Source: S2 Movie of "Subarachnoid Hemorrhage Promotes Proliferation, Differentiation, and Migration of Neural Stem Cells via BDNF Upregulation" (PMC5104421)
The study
The authors inject blood into the cisterna magna of adult Wistar rats to model subarachnoid hemorrhage (SAH), a bleed around the brain. They examine neural stem cells in the brain, and test what cerebrospinal fluid (CSF) from these rats does to cultured neural stem cells.

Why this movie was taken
It is one of three time-lapse movies comparing culture conditions: untreated control (S1), CSF collected from rats 7 days after SAH (S2, this one), and recombinant BDNF, a neurotrophic factor (S3). The cells are primary neurospheres (clusters of neural stem cells) grown from the telencephalon of gestational day 15 Wistar rats. The text says 0.5% CSF was used for the in vitro studies, but the movie caption does not give the dose. The frames are a single grey transmitted-light view with no fluorescent marker, labels, clock or scale bar. The frame interval, total duration and scale are not given in the text available here.

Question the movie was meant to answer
How do the cells in and around neurospheres behave over time in this CSF, and does their migration differ from that in the other conditions?

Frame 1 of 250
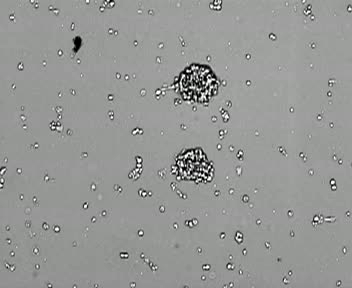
Two neurospheres sit among scattered single cells and small clumps, all grown from embryonic day 15 rat telencephalon, so they should be mostly neural stem cells and progenitors, perhaps with some young neurons and glia. In neurospheres generally, cadherin adhesion between neighbours holds the ball together. When cells at the rim gain a substrate they can grip, they send out processes and crawl away by pulling on new adhesions, so outward migration depends on the balance between cell-cell and cell-substrate adhesion. CSF from rats 7 days after hemorrhage may carry growth factors, cytokines or blood breakdown products that shift this balance, and the movie asks whether it does.

At the start both spheres are compact, with rounded cells packed to a knobbly edge and no halo of emigrants. The upper sphere already has one thin, straight process joining it to a few round cells just outside; this could be a leading or trailing process, or a tether, and a single frame cannot tell which. Most isolated cells are round and refractile with little spreading, though one small group far from the spheres also bears a straight extension. The culture is therefore probably early in attachment. Some round cells may be dying, which transmitted light alone cannot settle.

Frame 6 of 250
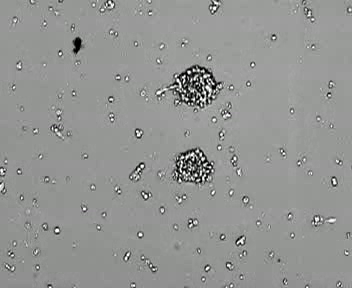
Cell-cell adhesion is winning over substrate grip in most small clumps. Beside the spheres, a bent row of about three cells folds into a tight trefoil, a curved chain next to the lower sphere shortens into a stubby rod, and a loose string just below that sphere gathers into a compact group. Probably, new cadherin contacts and cortical actomyosin tension pull weakly anchored neighbours together. Many nearby single cells barely move, which argues against bulk flow, although loose clumps could also partly roll.

The spheres themselves remain cohesive. The lower one becomes slightly rounder as its protruding edge draws in, and the upper one keeps a knobbly rim with no emigrant halo. Its process persists at similar length, so it is at least a stable link, but its outer cells now look more streamlined along it. One clump far to the side changes from rounded to elongated, possibly an early sign of spreading. Without the control movie, none of this can be attributed to the CSF.

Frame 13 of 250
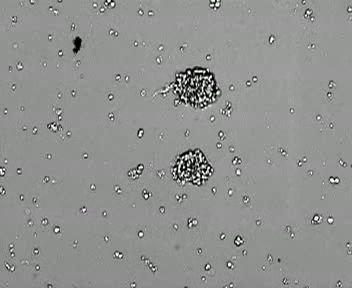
The cells are testing contacts and protrusions and giving many of them up, with no net outward migration yet. The upper sphere briefly pushes rim cells toward a neighbouring clump, which stretches as if to meet them, but both draw back and the rim closes again. Its long process loses its bright, swollen tip and ends as a thin, kinked, faint strand with cells bunched near its base, so it is remodelling, perhaps as tension falls or the tip cell flattens. Far from the spheres, the straight extension shortens abruptly into a round cell beside its clump, probably because weak adhesions release and cortical actomyosin contracts.

My earlier view that clumps were steadily compacting was too simple: the trefoil opens into a row before repacking as a pair, and the rod loosens. Near the upper sphere, one round cell travels to sit beside another that hardly moves. This suggests active crawling with little spreading, although rolling remains possible.

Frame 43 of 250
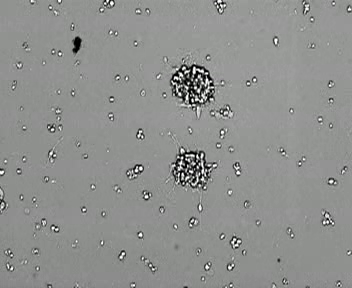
The system has shifted from tentative probing to outward migration, so cell-substrate grip now holds at parts of the rim. The lower sphere first sends a process to the small group just below it and takes that group in. It then reverses: a thin process grows from its upper edge, with a tapered cell body later bulging at its base, and a spindle-shaped cell leaves below, advances until it touches a small clump farther out, then draws partway back while tethered by a fine strand. The process-first order at the upper edge fits actin-driven leading-process extension followed by actomyosin pulling of the soma. The spindle's retreat suggests that its first contact did not hold.

The upper sphere's long process persists, then disappears abruptly as the rim rounds up, probably because its adhesion failed. New fine processes appear elsewhere on the rim, a spindle cell emerges below, and the neighbouring clump, briefly bridged to the sphere, flattens. Far away, an elongated cell with a long process appears beside another clump, so spreading is not limited to spheres. Many single cells stay round, perhaps nonadherent or dying. Delayed attachment could explain this timing as well as CSF.

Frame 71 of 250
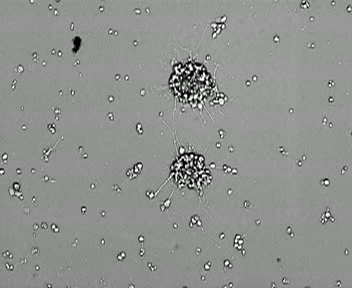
Both spheres now extend fine processes over much of their rims while their cores stay cohesive, so protrusion is outrunning cell escape. At the lower sphere, a process lengthens before a tapered soma emerges beneath it; the soma moves out quickly, then slows against a round cell while still tethered. This repeats the leading-process-then-soma sequence. The spindle cell that had drawn back now advances again and joins the small clump below, from which a process then reaches farther outward, so its retreat was temporary.

Contacts also form between spheres and outside cells. One lower-sphere process reaches a nearly stationary clump and becomes a thicker link, so that end is not a new emigrant. Above the upper sphere, a clump moves inward as a long strand spans the gap, suggesting actomyosin traction along the link or directed crawling. The neighbouring clump extends and retracts long processes, then settles against the rim, while the emerging spindle cell draws back. Migration therefore runs both ways. Whether these are neurites or progenitor processes is unknown without markers.

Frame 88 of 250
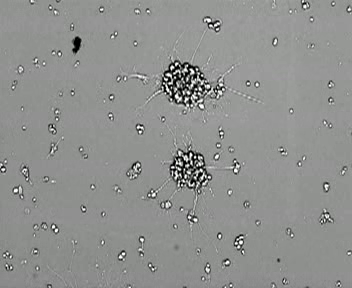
A rim cell now escapes the upper sphere, so cell-substrate grip can overcome cohesion there. A broad process emerges first, a flattened branched cell follows, and this then becomes a spindle that moves outward within a few frames, with its leading process reaching two round cells and fine strands left behind. The same sphere creeps slightly toward that side while its surroundings hold still, suggesting that traction on its processes is unbalanced. Fine processes nearby give way to a thicker one, perhaps by bundling.

The clump against this sphere rapidly sends a long process outward, which then persists, and a second follows. At the lower sphere, links join the clump below and the row of cells beside it. That row packs together late, at the end of a straightening strand, as tension would predict. The clump above the upper sphere stays tethered but gains little ground, so a link alone does not guarantee inward movement. Branching processes also reach in from beyond the lower field edge, probably from another sphere. Many single cells remain round.

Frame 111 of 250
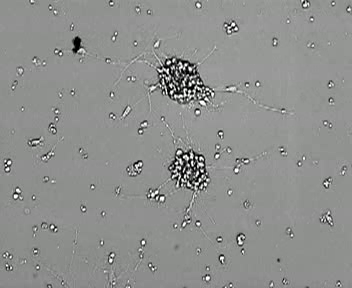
Emigration from the upper sphere now involves several cells leaving from different sides, so cells are overcoming rim cohesion repeatedly. The first escapee leaves the two round cells it had contacted, turns, and travels far out while a long curved strand trails back to the rim. Below it, another process lengthens before a soma slides out as a spindle, briefly branches at its front, then later shortens. A third soma leaves the upper rim last.

On the opposite side, the long process persists for many frames before a forked soma emerges along it and becomes a spindle. That process was therefore a leading process, at least in part, whichever cluster the cell came from. Actomyosin probably pulls the soma toward adhesions made earlier at the front. The adjoining clump compacts into the sphere, which elongates and creeps toward the side with most emigrants.

The clump above loses its tether, drifts off and packs together. Around the lower sphere, linked groups send long processes outward, but its core stays cohesive.

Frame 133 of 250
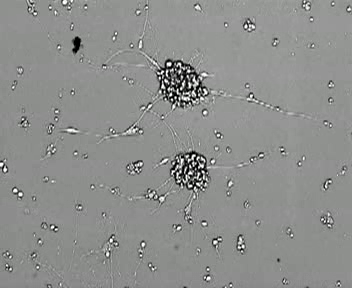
Emigration is becoming a relay, with several cells reaching forward, pausing and then jumping. The spindle below the upper sphere turns away, lengthens a leading process while its soma hardly advances, then moves quickly along that direction. This stop-and-go pattern suggests actomyosin contraction once front adhesions hold. The forked cell at the rim behind it branches, keeps the branch pointing outward, and arrives near the two round cells beside the first cell's trail. It may be following that strand, though a shared substrate cue is also possible. Another soma lies on the strand behind it.

The first escapee passes far out and can no longer be traced with confidence. The opposite emigrant slows beside round cells while its process tip advances. The cell above replaces its fork with one long process before its soma shifts.

The lower sphere releases another rim cell, this time beside the gap: it first points along the processes that lead toward the upper sphere, then apparently turns sideways. The upper processes of the lower sphere connect, through a round cell, with the upper sphere. The upper sphere's bulge packs back in, so its elongation was temporary.

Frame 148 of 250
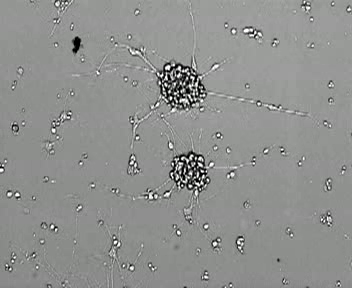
Tethers and strands are now serving as routes between groups as well as ways out. The rim cell leaving the lower sphere turns upward, becomes a spindle, and sits on the processes spanning the gap toward the upper sphere, so contact guidance is likely. The cell above the upper sphere moves inward instead: its soma meets the curved strand, which kinks there, then the cell branches and its old outward process withdraws.

New exits still start with a process. One on the upper rim lengthens over many frames before a tapered soma appears at its base, while a neighbouring rim cell moves out as a tethered spindle with a forked front.

The forked emigrant below drops its outward reach and swings its process round to contact the clump beside the lower sphere, weakening my idea that it was following the first trail. The spindle ahead apparently turns and gathers with round cells. The opposite long strand straightens, probably under tension, as its tip gains no ground. Both cores remain cohesive.

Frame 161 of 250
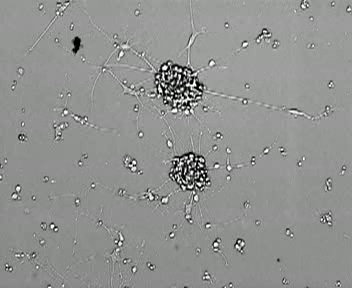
Rim cells keep emigrating, but many reverse or reroute, so direction depends on which contacts hold. The forked emigrant below the upper sphere abruptly lets go of the clump it had just contacted and draws back close to the rim, and the clump rounds up. It then flattens, branches, and extends a thin process to the node on the curved strand. This partly revives the idea that the first trail attracts cells. A lower-rim cell briefly emerges as a spindle along an existing process, then apparently slips back.

On the upper rim, the tapered soma jumps outward along its long process and forks, again leading process first. Along the opposite strand, the soma advances and the tip finally reaches round cells, so that strand was stalled only temporarily. Beside the curved strand, a cell turns star-shaped with a new long process.

Beside the lower sphere, a pair spreads, then one cell settles across the strand, suggesting that strands capture cells. The cell spanning the two spheres barely moves.

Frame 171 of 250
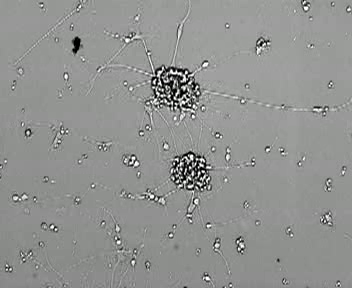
The culture is now reorganising its traction lines more than it is losing cells from the spheres. On the long strand, the soma slides out to the round cells by about mid-interval while its leading process runs on beyond the field. The upper-rim emigrant resolves its fork into one outward process and advances as a spindle, so the losing branch was probably withdrawn once the other gripped.

Other cells go back. The branched cell below the upper sphere returns to the rim but keeps several processes, which join the near-parallel bundle reaching toward the lower sphere. A bottom-rim soma emerges along a process touching two round cells, then apparently slips back. The curved strand tightens into a sharp angle at its node, suggesting tension there.

Contacts also change partners: a spindle near the outlying clump is drawn into it as the clump packs, and a faint process later links it to a rim cell. The cell settled across the lower sphere's strand moves off again, so strand capture is reversible.

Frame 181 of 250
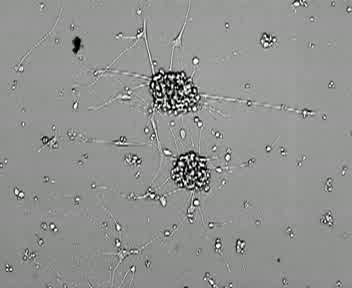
The two spheres are being drawn into a wider network, because new processes and somata now converge on the gap between them. A cell at the upper sphere's lower rim extends a thick process that soon runs past the lower sphere's flank and bends toward the adjoining clump. A bottom-rim soma enters the gap and sits among the strands there, while a cell already in the gap reaches the lower rim and stays. An outside cell also approaches as a bipolar spindle, so guidance toward this region is possible. A diagonal strand now links the group below the lower sphere with the network farther down.

Outward exits continue: one soma slides out along its process, pauses beside a round cell, then extends a new front. At the kinked strand's node, a process grows straight outward.

Established fronts can fail, however. The long opposite strand abruptly loses its leading process and its soma slips back slightly, probably after front adhesions release. The upper-rim emigrant also shifts rimward and broadens.

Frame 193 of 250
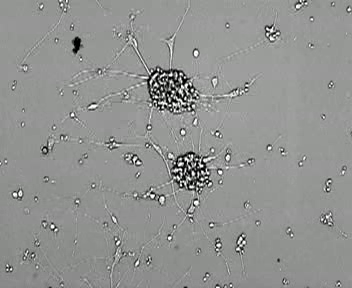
Front adhesions keep failing and re-forming, so cells trade lost ground on one side of the upper sphere for new exits on others. The long opposite strand shortens by a large fraction in uneven steps. Its soma slides back with round cells gathered on it, then sends out a new process in a different direction. Last note's slight slip was therefore the start of a real retraction, probably actomyosin contraction no longer resisted at the front.

Just above it, a rim cell emerges as a spindle, turns triangular and branched, then rounds to a teardrop beyond the rim. On the other side, the cell that had paused beside a round cell travels far along its process.

In the gap, a tapered soma appears along the thick process and glides beside the lower sphere, whose flank the process follows to the group below. This strengthens the case for contact guidance. The curved strand swings outward as its straight outward process shortens, suggesting tension released there. Both cores stay cohesive.

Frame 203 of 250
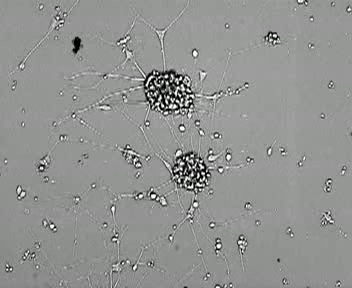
Cells are swapping partners across the gap between the spheres, and tension along the strands redistributes as they do. The horizontal strand beside the gap loses its reach toward the thick process. That process straightens at about the same time, suggesting a sideways pull was released. Its soma then glides to the lower sphere's rim, as in nucleokinesis or traction toward a firm anchor. The cells on the horizontal strand meanwhile drop onto the adjacent clump and pack against it.

Direction remains reversible. The soma that had travelled far from the upper sphere leaves its strand and heads back rimward with its process now pointing inward, probably a polarity flip. The triangular emigrant on the upper rim advances a little and grows a second long process, becoming Y-shaped, while its neighbour draws rimward and branches.

On the opposite strand, the new process is lost, but a forked soma now appears joined to the outlying clump by an angled process. Both cores stay cohesive.

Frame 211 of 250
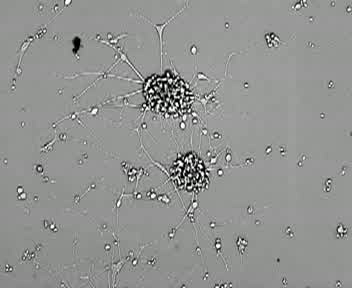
Strands are losing tension and far anchors while nearby cells re-polarise along firmer contacts. On the long opposite strand, the row of round cells collapses toward the soma and the outer reach disappears. The angled process stays straight for longer, then slackens into a curve on the side facing the sphere, while its arm toward the outlying clump becomes faint. Tension in it has probably dropped near the sphere, but a lasting break from the clump cannot be claimed. The thick process between the spheres also bows, suggesting lost tension, although its soma stays at the lower sphere's rim.

Other cells gain direction. The triangular cell beside the upper sphere becomes a spindle with a process pointing outward, and the Y-shaped emigrant advances slightly. Its neighbour extends straighter, longer processes. The spindle I described heading rimward apparently moves outward onto the curved strand and rounds up, so any polarity flip was brief.

Far from the spheres, a soma glides well along an existing process whose front advances, again process first. The clump beside the lower sphere repacks as its incoming strand fades. Both cores remain cohesive.

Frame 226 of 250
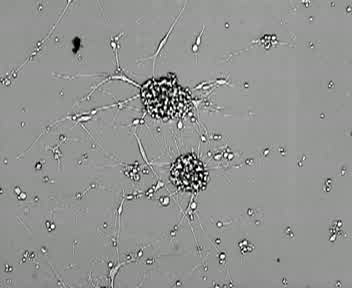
Cells are committing to one direction in quick jumps, and strands now carry somata both ways across the gap. The Y-shaped emigrant above the upper sphere holds both arms for several frames. Its soma then shifts abruptly into one arm and becomes a spindle, while the other shrinks to a side branch, as expected if one front adhesion wins and actomyosin pulls the nucleus after it. Its neighbour instead draws rimward and arches across adjacent processes.

On the upper sphere's flank facing the outlying clump, a rim cell emerges as a teardrop and quickly reaches a single round cell well outside. The two touch, and by the end of the interval the outer one of the pair is a spindle pointing farther outward. Either the newcomer has slid past or the round cell has started to move. The earlier triangular cell also advances, with a second soma aligned behind it.

In the gap, the soma at the lower sphere's rim leaves again, becoming a spindle pointing toward the upper sphere, while another soma moves from that rim toward the row of cells below. The lower rim was therefore a stop, not the firm anchor I suggested. Both cores stay cohesive.

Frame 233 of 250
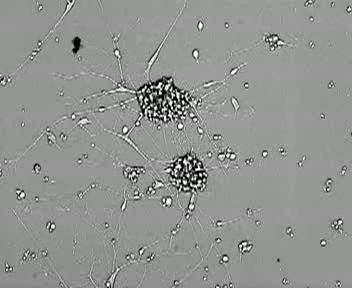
Cells are changing carriers: some leave a shared strand while others take a new one. The gap spindle nears the small chain hanging from the upper sphere, then its front forks late and sends an arm outward, while its rear still reaches the lower sphere. Probably two fronts now compete for adhesion.

On the flank facing the outlying clump, the leading cell of the row drops off its strand, turns triangular, then becomes a free spindle, and a follower continues outward. On the other flank, a soma lying on the kinked strand likewise peels aside and flares. The upper sphere creeps slightly toward that second flank, and about as much toward the lower sphere, as the kinked strand flattens and its node draws in. This is consistent with redistributed tension, including pull from the gap processes.

The Y-shaped emigrant's commitment was overstated: its side branch disappears and its soma slips rimward, although its long process persists. Above the spheres, the rim cell and the round cell that had met part again, one moving outward as a spindle and the other staying as a round body. They were separate cells before they touched, so this is contact and departure, not division.

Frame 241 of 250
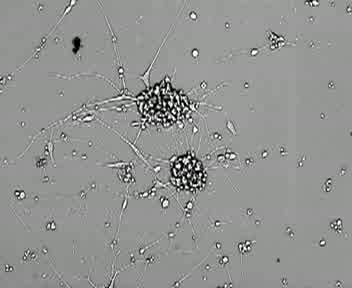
Somata are again moving both ways along persistent processes, and the gap spindle's competing fronts resolve against advance. Its outward fork straightens while its soma slides back toward the lower sphere, leaving only a thin link to the chain from the upper sphere. Another soma buds from the lower sphere's adjoining rim early on, then moves out among the strands.

On the upper sphere's flank facing the outlying clump, the follower abruptly leaps along its path and rounds up near that clump, a trailing process still visible; the cell behind barely advances and rounds late. The Y-shaped emigrant's soma keeps slipping until it flares as a triangle at the rim, yet its long process persists. Probably the front stays anchored while rear adhesion and actomyosin pull the soma home. Its neighbour also shifts rimward, its fork replaced by a long straight process.

The strands on the other flank converge, possibly zippering together by adhesion, and the soma that had peeled off them narrows again into a spindle alongside. Above the spheres, the two cells that had met stay well apart, one holding its place as a round cell. Both cores remain cohesive.

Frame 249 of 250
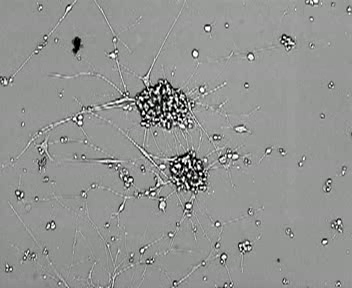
The culture ends with cells still emigrating, and it now shows its best candidate division. On the flank with the converging strands, the spindle that had peeled off rounds up abruptly, then is replaced by two touching round bodies of similar size, each covering about half its bright area. The smaller round cell on the adjacent strand stays separately visible, so it is not one of the pair. That sequence fits a progenitor rounding for mitosis and splitting, although a cell arriving unseen between images remains possible.

The gap spindle keeps gliding toward the lower sphere as its strand straightens onto that rim. Beside it, a cell on the adjoining clump stretches into a long bipolar spindle that reaches toward the lower sphere at one end and toward the branched cells far out on that side at the other. Above the upper sphere, a round cell moves outward quickly along its strand, then slows and branches. The free cell on the other flank turns triangular, then re-polarises outward.

Neighbouring processes beside the dividing cell merge into a thicker bundle, supporting zippering. Of the two cells that met and parted above the spheres, the mobile one shifts again while the round one stays put.

Both cores survive as cohesive hubs of a bridged network. Whether CSF promotes this needs the control and BDNF movies.

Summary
Neurosphere cells balance adhesion to neighbours against grip on the substrate. At frame 1, both spheres are compact, with one process on the upper sphere. Through frame 13, small clumps join and part, and probing cells draw back. The lower sphere releases the first tethered somata between frames 28 and 58, one of which retreats before settling in a small clump. A rim cell escapes the upper sphere by frame 88, and several follow by frame 111. Often a process precedes its soma. Probably, actin extends a leading process, front adhesions hold, and tension and actomyosin bring the soma along in bursts, as described for migrating neurons [PMC7490296]. From frames 148 to 211, processes bridge the gap, somata move along them both ways, and strands slacken or recoil when anchors apparently fail. From frames 226 to 249, somata still reverse, flank processes merge into a thick bundle, and one cell probably divides. Both cores stay cohesive, so emigration and return remodel their surroundings without dispersing them. The file repeats images, so its 250 frames hold only about 100 distinct views. The interval between them is unknown, so no speeds can be given, and a jump between two views may have been smooth.

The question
The movie partly answers it. In this CSF, neurosphere cells extend processes, emigrate, travel along strands and often return, while the cores persist. Many isolated cells stay round, so the response is uneven. Process extension and emigration are not specific to CSF: in the control movie, spheres bear processes from the start and release cells early. There, however, many released cells stay near the rim and no strand network bridges the two central spheres, which lie farther apart. The single BDNF sphere sends out long processes, branched cells and a chain of cells. The textured fraction of the zone just outside the cores rises from about 0.13 to 0.28 and 0.14 to 0.37 here, 0.10 to 0.22 and 0.07 to 0.17 in control, and 0.04 to 0.28 with BDNF. This suggests more outgrowth in CSF than in control, but cannot establish it: there is one field per condition, contrast and neighbouring cells affect the measure, and dose, interval and scale are unknown. Without markers, progenitors, neurons and glia cannot be separated.

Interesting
First, the upper core moves by about 0.8 of its starting diameter, while eleven tracked outside cells show almost no net drift. It moves first toward the flank with most emigrants (mainly from about frame 80), then also toward the lower sphere (after frame 161), and the gap narrows by more than half. The two central control spheres move only about 0.2 diameters after field drift is removed; the BDNF sphere moves about 0.6. Unbalanced traction could pull whole spheres. I am confident of the movement, less so of the cause. Cutting the strands with a laser, traction force microscopy or blebbistatin would test it.

Second, somata use other cells' strands as routes in both directions (frames 148 to 241). This could be chain-like or neurite-guided migration, with moderate confidence. Sparse labelling with DCX, βIII-tubulin and GFAP staining, plus blocking of PSA-NCAM or N-cadherin, would identify the carriers and their adhesion.

Third, a spindle far from the core rounds up and is replaced by two similar bodies (frames 243 to 248), so emigrants may still proliferate. Confidence is moderate, because the split falls between two views. CSF from patients with subarachnoid hemorrhage raises Ki-67 labelling in cultured rat neural stem cells [PMC5773507], but one event cannot show such an effect here. Live H2B imaging, EdU and phospho-histone H3, compared across the three conditions, would test this.

